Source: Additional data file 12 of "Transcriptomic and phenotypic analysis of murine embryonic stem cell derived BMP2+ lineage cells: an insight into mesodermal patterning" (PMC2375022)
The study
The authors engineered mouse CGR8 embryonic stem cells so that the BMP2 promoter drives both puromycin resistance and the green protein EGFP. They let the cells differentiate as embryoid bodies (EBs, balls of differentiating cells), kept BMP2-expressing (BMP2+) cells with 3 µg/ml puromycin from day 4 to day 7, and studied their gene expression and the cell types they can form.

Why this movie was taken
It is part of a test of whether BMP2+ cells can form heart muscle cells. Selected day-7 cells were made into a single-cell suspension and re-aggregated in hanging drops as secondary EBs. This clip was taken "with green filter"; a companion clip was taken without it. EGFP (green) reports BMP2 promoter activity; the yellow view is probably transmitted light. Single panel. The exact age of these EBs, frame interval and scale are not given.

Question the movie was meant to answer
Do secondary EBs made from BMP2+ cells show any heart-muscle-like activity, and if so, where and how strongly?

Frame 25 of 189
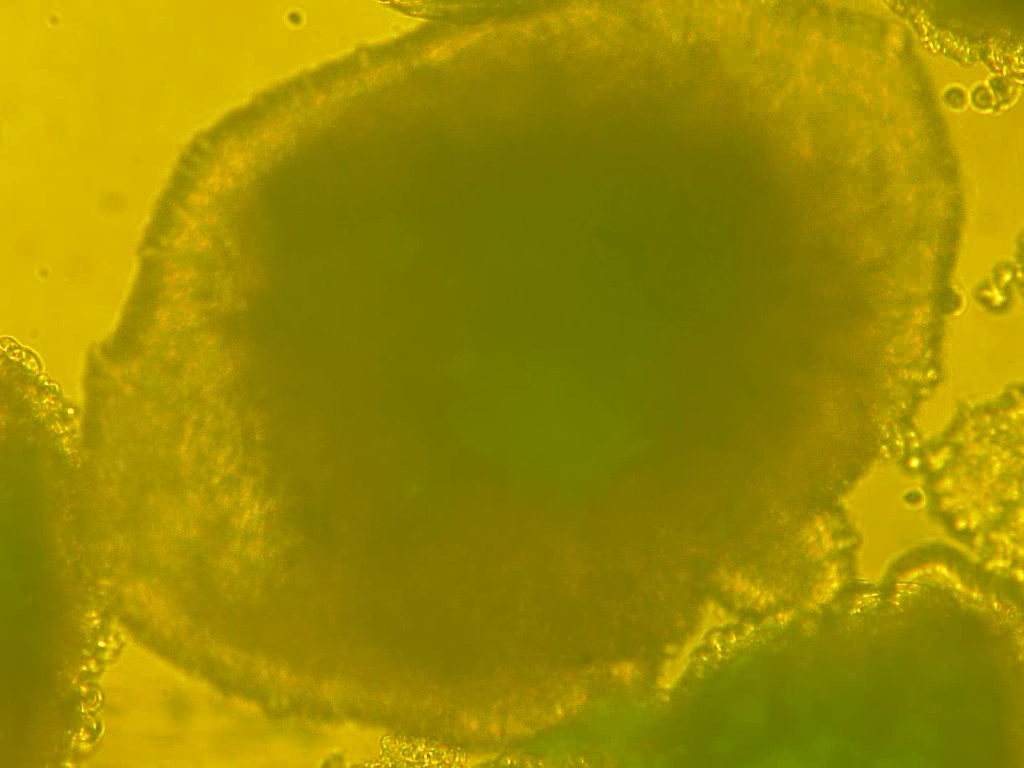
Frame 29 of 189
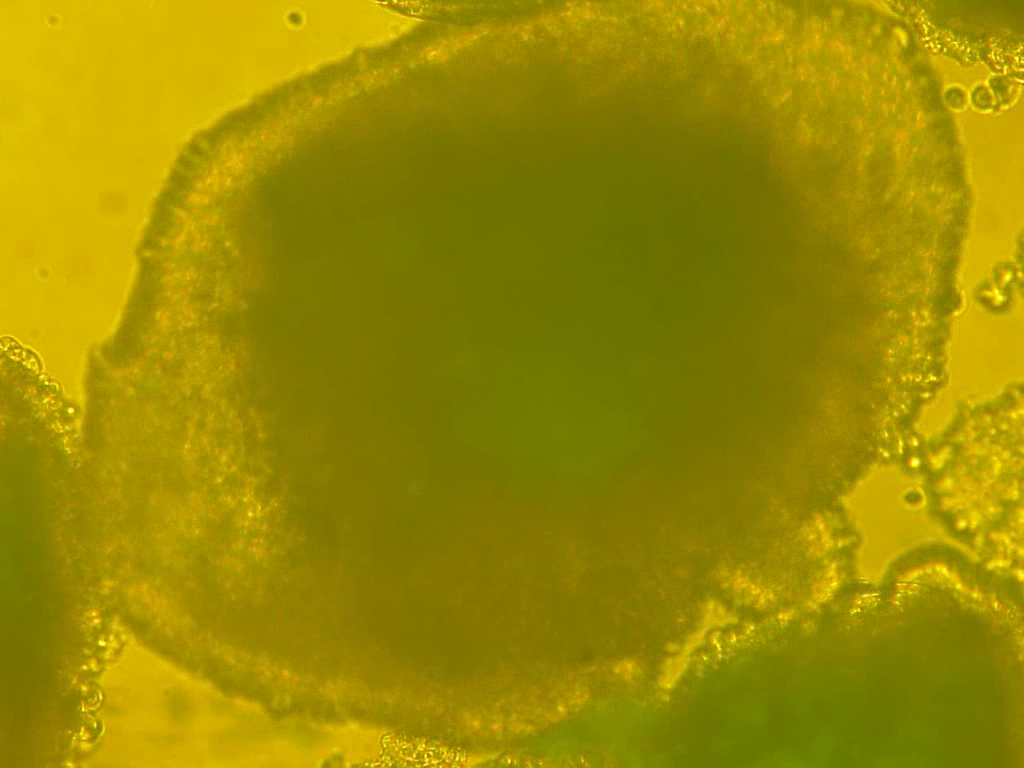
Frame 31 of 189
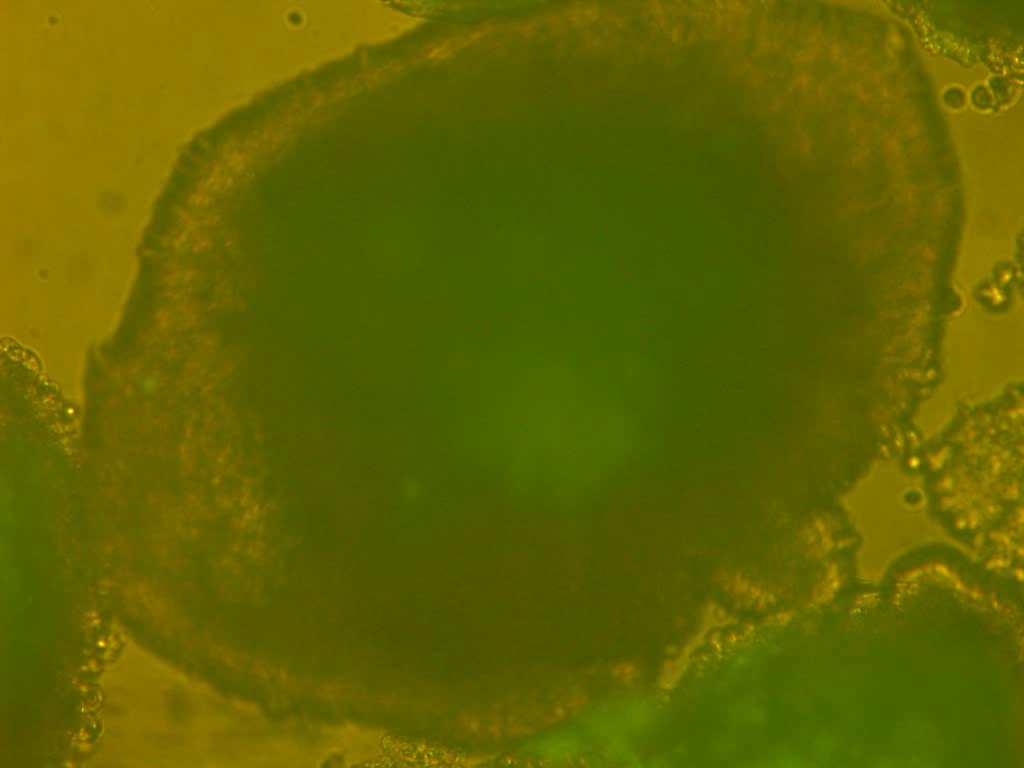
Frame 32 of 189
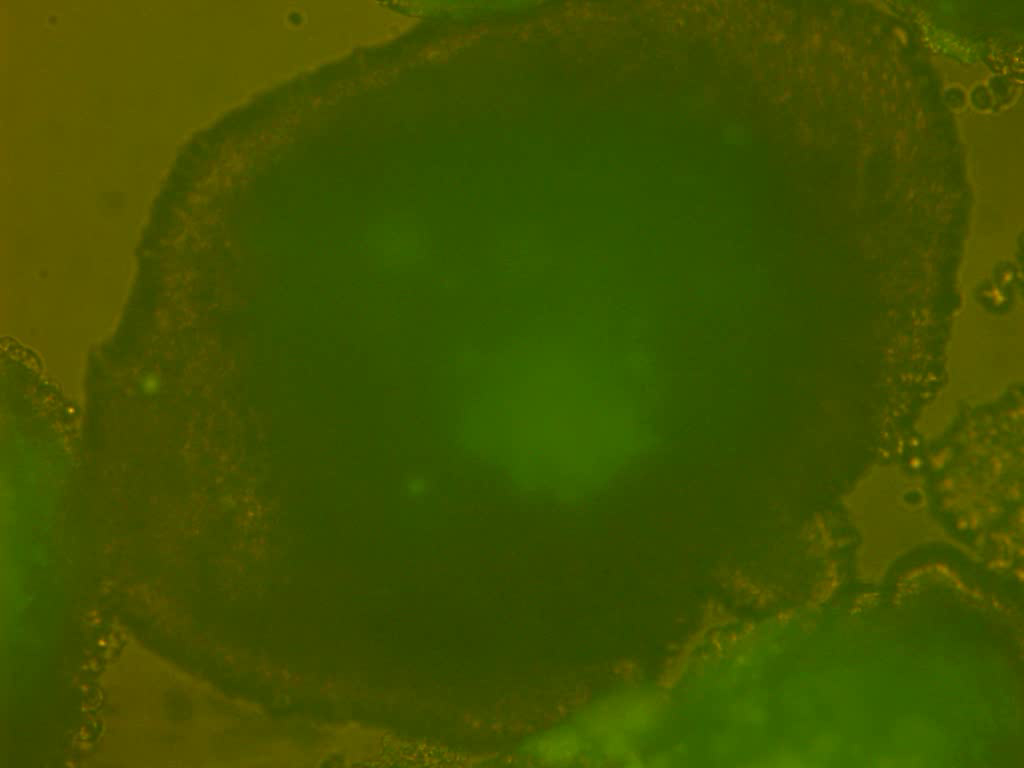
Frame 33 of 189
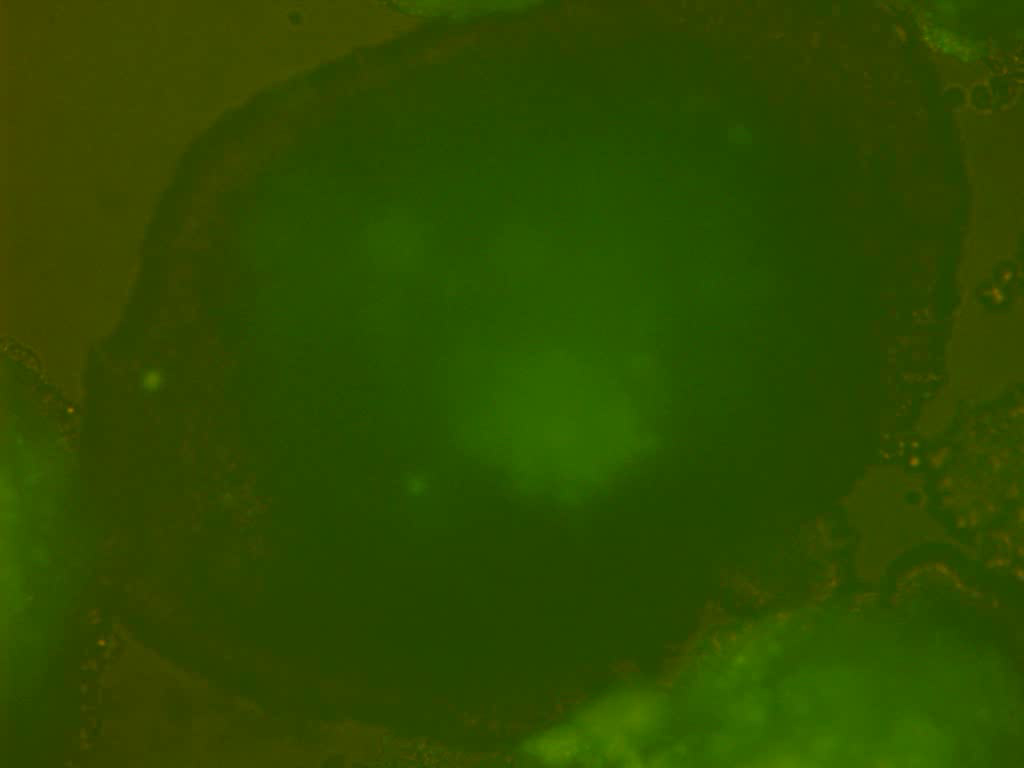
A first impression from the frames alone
Two contracting regions keep a fixed order and lag, opposite flank first. Seen: the opposite flank is drawn in about one frame before each active-flank pull (27/28, 30/31, 33/34, 103/104, 124/125, 127/128, 178/179), at one shared rate, with no observed reversal or dropped response. The active flank and deep EGFP domain are nearly still during the early movement, so simple dragging by the active flank is unlikely. Established: cardiomyocytes coupled by gap junctions can share a pacemaker, and conduction takes time. Inference: two cardiomyocyte patches may be joined by a slow or winding path with stable one-to-one coupling. A single deep muscle that shifts tissue from side to side could also explain it. The background asks only whether and where activity occurs, so this coordination goes beyond it.

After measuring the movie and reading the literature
Two beating patches fire in fixed order
In the one ball of mouse stem-cell-derived tissue that could be timed, a patch on one edge contracted first and a stronger patch about 0.45 mm away followed roughly a quarter of a beat later, in all 26 beats paired in this movie and consistently in a second clip of the same ball.

Two limits come first. Only one body could be timed: other bodies in the clips drifted too much. And no file here records voltage, calcium or coupling, so the mechanism is untested.

Within that body the observation holds. In this movie a beat lasts about three frames. The left flank moved before the right pull in 26 of 26 paired beats, and exactly one frame before in 25. A focus at the upper-left rim converged in the early frame only (-0.044 +/- 0.003, against zero the frame before). Five of the reader's seven quoted pairs fall where the lamp was changing and were not measured.

Three frames per beat could mislead, so the companion clip matters. Its first scene shows the same body for about 41 beats, with a period of 19.5 raw frames. Folded on beat phase, it shows rest, shortening at the upper left, relaxation, then stronger shortening at the upper right. In all 22 early samples the left focus shortened while the right arc did not (-0.0015 +/- 0.0021). The lag is 5.4 raw frames (95% 4.7-5.95), about 28% of a cycle.

Some measurements pull the other way. The lag fell from 5.85 to 4.75 frames over the scene. Relative timing was tight against the upper-right region (SD 0.11) but looser against the mid-right (SD 0.34), and phase alignment used both flanks. Other sites converge too, so 'exactly two patches' is not shown. The right flank is pushed outward early, not still.

One muscle shifting tissue sideways, or passive drag, fits poorly with separate foci shortening at separate times. The best reading is at least two contractile areas coupled one-to-one. A top site was stretched in the left event and shortened with the right, suggesting a step delay; that is one location. Which patch drives, and whether the link is electrical or stretch-triggered, remains open. The foci lie about 450 um apart by Figure 5c's scale bar.

The paper calls the motion jellyfish-like, and Figure 5c already marks three contractile areas at these places, without timing. The nearest paper opened, PMC7471119, reports a first and a delayed second region in 13 of 22 mouse ES-derived heart organoids. PMC3123623 shows that fibroblast bridges slow coupling. What remains new is the measured order and lag in one BMP2-derived body: a new case of a known kind.

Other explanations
Rivals to two coupled contractile areas:
1. One deep muscle shifts tissue from side to side (about 7%). For: dense core not trackable. Against: separate foci at opposite rims converge at different phases, left back near zero while right shortens.
2. Left movement is drag or recoil (about 2%). Against: starts about 5 raw frames before the right pull, after flat rest, with no right shortening.
3. Two unrelated patches with equal rate by chance (about 4%). For: lag drift across thirds. Against: 26 of 26 order in the main movie, small relative shift versus +/-1 frame common wander, with the circularity noted.
4. Out-of-plane tilt mimics left shortening (about 5%). Against: arrows converge from several directions in two clips.
5. One continuous wave around the rim (about 10%). For: several sites converge early, the inner site slightly later. Against: the top site contracts with the right arc; one site only.
6. Sampling alias (under 2%). For: 3 frames per beat in the main movie. Against: same order in S11 folded from about 41 beats.

Within the best explanation, the link may be electrical or mechanical. Stretch triggering (perhaps one chance in five) fits the stretched top site and the 0.8 px outward push; nothing here excludes it.

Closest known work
NEAREST, opened: PMC7471119, mouse ES-derived heart organoids. Voltage mapping found an atrium-like region activating before a ventricle-like one with 'substantial conduction delay' in 13 of 22. Same: mouse ES aggregate, two regions, fixed order and delay. Differs: FGF4/laminin-entactin organoids and electrical recording. What is left as new here is small: a measured two-step contraction, about 28% of a cycle, in ONE BMP2-selected secondary body, by motion only, without cell identity.

PMC3123623 (opened): cardiomyocytes bridged by fibroblasts synchronise with longer delay (two fibroblasts, 180 um: 11 ms) and sometimes lose synchrony. Same: slow 1:1 coupling across non-muscle cells. Differs: 2D chip, much shorter delay.

PMC4710702 (opened at keyword passages): regional calcium synchronisation in human iPS cardiomyocyte clusters; no fixed two-site lag in what was read.

PMC4585316 (not opened): slow conduction in strands with murine ES-derived cardiomyocytes.
PMC8313529 (not opened): mechanical communication between cardiac spheroids, relevant to stretch triggering.

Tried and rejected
Period finding on S11 scenes 2-3 and S10 failed: drift and codec jumps dominated; frame-difference traces show bursts but no two-site timing. These are failures of the test, not evidence of absence. An automatic early site at (608,248) in the dense core was a tracking failure (rest SD 2.0, only 59% of early samples negative) and was replaced by the upper-left focus, chosen from the early-phase map. Stillness of the dense core and EGFP domain was rejected as unmeasurable. Which patch drives could not be tested: rate barely changed, no dropped beat seen. A lag trend across thirds (5.85, 5.25, 4.75) is neither claimed nor excluded. A check errored and a check returned nothing; both redone. Absolute time was not available.

